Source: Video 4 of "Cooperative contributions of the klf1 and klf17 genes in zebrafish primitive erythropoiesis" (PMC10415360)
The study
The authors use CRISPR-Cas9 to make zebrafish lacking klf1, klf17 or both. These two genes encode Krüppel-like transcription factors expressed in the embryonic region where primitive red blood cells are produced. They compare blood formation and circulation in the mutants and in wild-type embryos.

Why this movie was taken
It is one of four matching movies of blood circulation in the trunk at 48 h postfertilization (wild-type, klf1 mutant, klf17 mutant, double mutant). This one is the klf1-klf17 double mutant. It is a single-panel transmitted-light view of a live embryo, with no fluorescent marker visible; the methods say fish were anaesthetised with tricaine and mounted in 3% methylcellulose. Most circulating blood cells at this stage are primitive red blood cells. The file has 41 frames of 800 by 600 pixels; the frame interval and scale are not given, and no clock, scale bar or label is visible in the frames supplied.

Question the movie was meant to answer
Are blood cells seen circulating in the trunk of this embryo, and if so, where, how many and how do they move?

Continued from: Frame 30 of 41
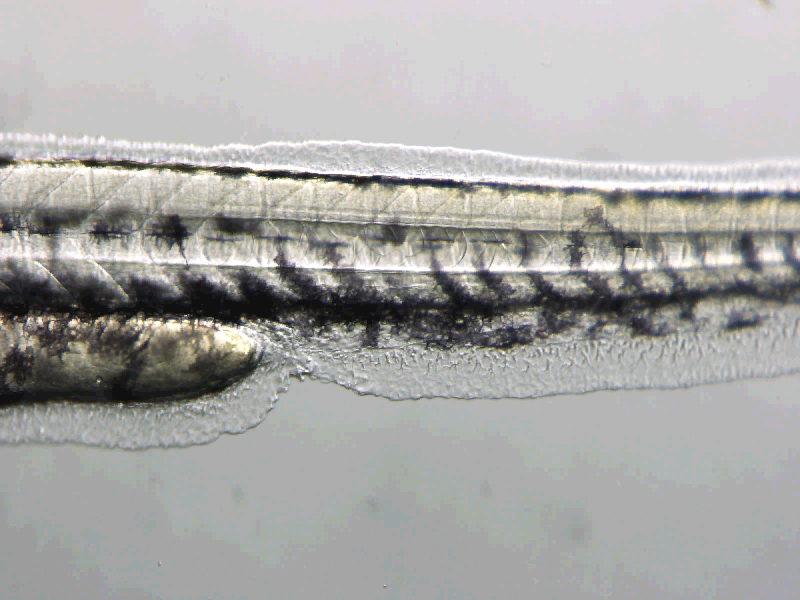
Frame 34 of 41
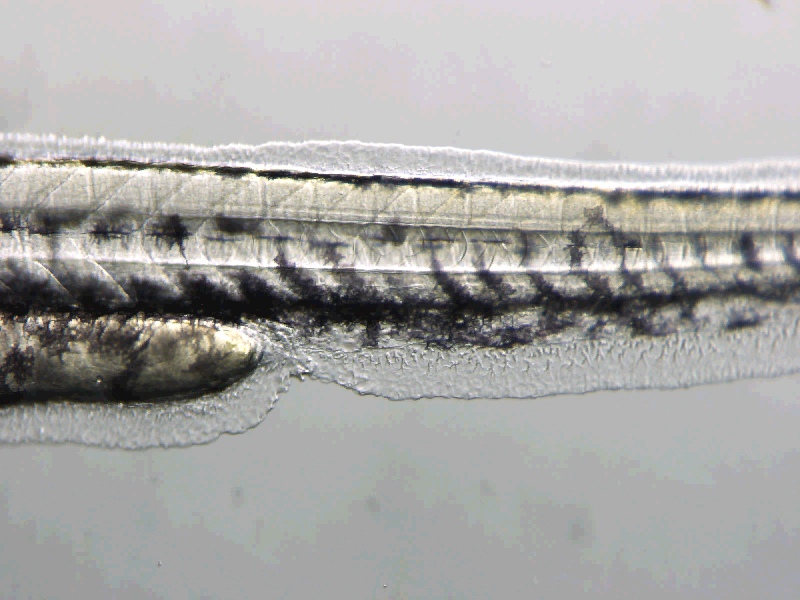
At the fourth boundary behind the anus, a descending cell and a rising cell pass at about mid-height over these four steps. In the third vessel another cell reaches the back and turns tailward, and headward of the anus cells complete most of the descent of the second vessel. The double mutant's side branches therefore exchange blood between aorta, dorsal vessel and vein, though with few cells.

Aortic blood runs tailward at about a third of a somite per frame through most of the interval, a slow phase between surges. In zebrafish generally, primitive macrophages and neutrophils also exist by this age and some circulate, so not every body need be a red cell. With no marker, lineage and haemoglobin content cannot be judged, but most circulating cells at this stage are normally primitive red cells.

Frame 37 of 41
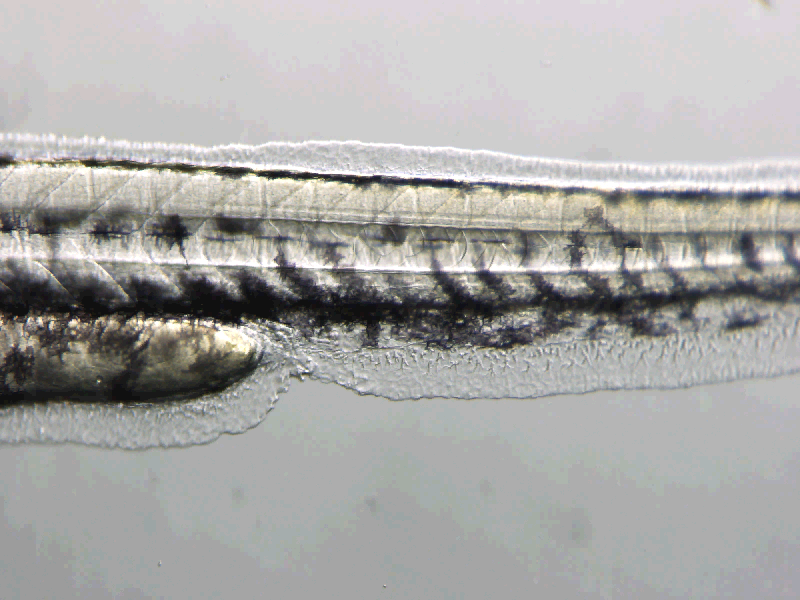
The rising cell at the fourth boundary behind the anus reaches the back, while a new cell starts down the fifth vessel and another climbs the third. These are single cells again, in vessels that are otherwise empty of visible cells, so the double mutant's shortage lies in how many cells are carried and not in whether blood moves.

Behind the anus, where the caudal vein continues toward the posterior cardinal vein, cells pass through the pale tissue and leave headward along the curved vessel under the pigment. Venous return therefore reaches the trunk. In the aorta the flow remains tailward and quickens for part of this interval. A nearly fixed cell farther headward shows that a few vessels stay stagnant even in an embryo with working circulation.

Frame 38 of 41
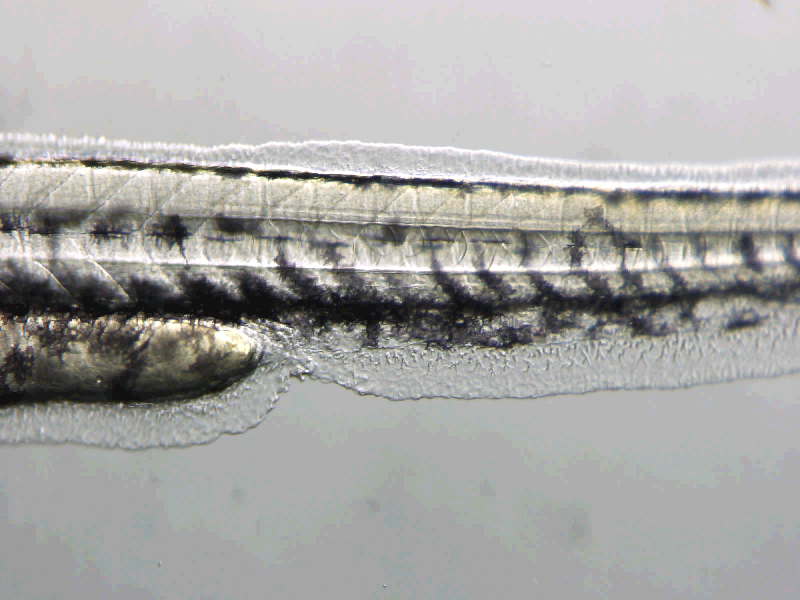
The double-mutant circulation advances on both sides of the intersegmental loop in this single step. Cells rise in the third vessel behind the anus and in the one just headward of the anus level, while cells descend in the fourth and fifth vessels. A cell that has reached the back at the fourth boundary moves onto the dorsal longitudinal vessel.

Aortic blood moves tailward by about a third of a somite and venous blood near the tail returns headward by about a quarter. The changing texture beside the ventral pigment includes cells passing through the caudal vein plexus, though compression adds noise there. Flow is thus intact while occupied vessels hold few cells, which continues to point to a shortage of cells and not to a failing pump.

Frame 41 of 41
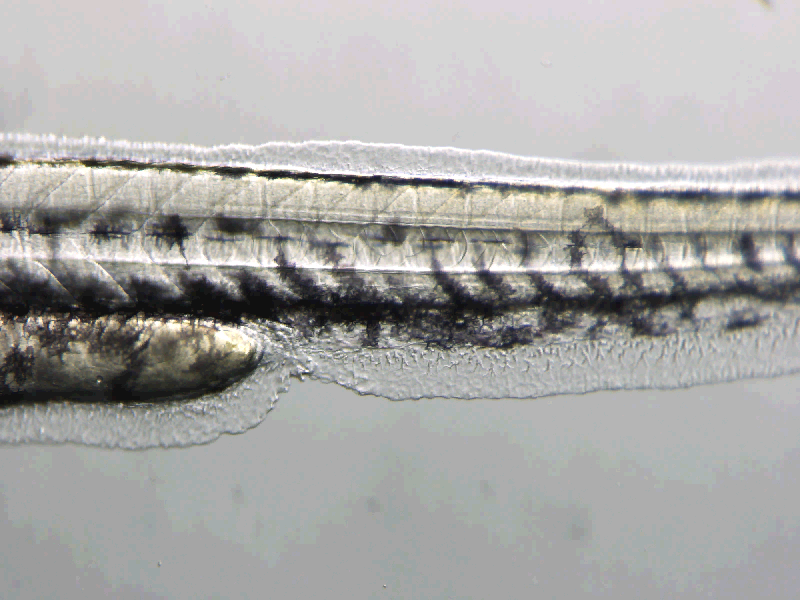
The double-mutant trunk is still circulating blood as the movie ends. The cell in the third intersegmental vessel behind the anus reaches the back and turns tailward, the one just headward of the anus level also reaches the back, and the cell in the fifth vessel descends. The caudal vein plexus remains in motion.

For the movie's question, cells circulate through every visible part of the loop: tailward in the aorta, up and down the intersegmental vessels, along the back, and headward in the caudal vein. About six cells, three to eight, can be made out at a time in the intersegmental vessels across the whole field. That is sparse, probably because primitive red cells form, mature or survive poorly without klf1 and klf17. Cells in the aorta and vein overlap pigment and each other too much to count. Haemoglobin staining and a red-lineage reporter could show whether the cells present are immature or pale.

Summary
In zebrafish generally, the heart sends blood tailward through the dorsal aorta, and it returns through the caudal vein plexus and posterior cardinal vein, with intersegmental vessels linking both to a vessel along the back. At 48 h, most circulating blood cells are primitive red cells. Klf1 in vertebrates activates globin and red-cell membrane and cytoskeleton genes, so losing klf1 and klf17 could impair red-cell production, maturation or survival.

This double mutant has a well-formed trunk and a working circulation. Throughout frames 1–41, blood in the aorta moves tailward and blood in the caudal vein moves headward, while single cells climb or descend the intersegmental vessels. Between frames 13 and 24 one cell climbs the third vessel behind the anus, turns into the dorsal longitudinal vessel and travels tailward toward the next boundary. Aortic flow surges about every seven frames, probably with the heartbeat. Cells in the side branches are sparse. The frame interval is unknown, so speeds cannot be given in seconds.

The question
Yes, blood cells circulate in this embryo. In the aorta near the tail, blood advances by about a quarter of a somite per frame in slow phases and more than half in surges. Caudal vein blood near the tail returns at roughly a quarter of a somite per frame. In the intersegmental vessels, about six cells are visible at a time (three to eight), moving dorsally in some and ventrally in others, from nearly still to about a sixth of the vessel's height per frame. Cells in the aorta and vein are too overlapped by pigment and each other to count.

Counted the same way in the matching movies, the intersegmental vessels hold about 17 cells per frame in the wild type, 19 in the klf1 mutant and 23 in the klf17 mutant. The double mutant thus carries roughly a third as many, or fewer. This is one embryo per genotype, and crowded or blurred cells were undercounted in the others, so the ratio is approximate. The movies show fewer cells, not why. Haemoglobin content cannot be read without staining.

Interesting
1. The shortage appears only when both genes are lost, in these single embryos. That suggests klf1 and klf17 can substitute for each other in making primitive red cells, with moderate confidence. An earlier klf17 mutant also had circulating blood cells at 36 h, and redundancy among klf genes was proposed (PMC6763433). Counts in many genotyped siblings, and re-expression of each gene in the double mutant, would test it.

2. Rising and descending cells pass each other at one somite boundary (frames 13–16 and 30–34). They are probably in an arterial vessel on one side of the body and a venous vessel on the other, seen in overlay. A focal series in embryos with labelled vessels would confirm this, and would show whether the artery–vein balance is normal when so few cells flow.

3. Some intersegmental cells creep or sit still while the aorta pulses (the first vessel behind the anus, frames 1–24). They may be catching in narrow lumens, or those branches may carry little plasma; the movie cannot separate these. Tracer beads injected into the blood would show plasma flow directly.

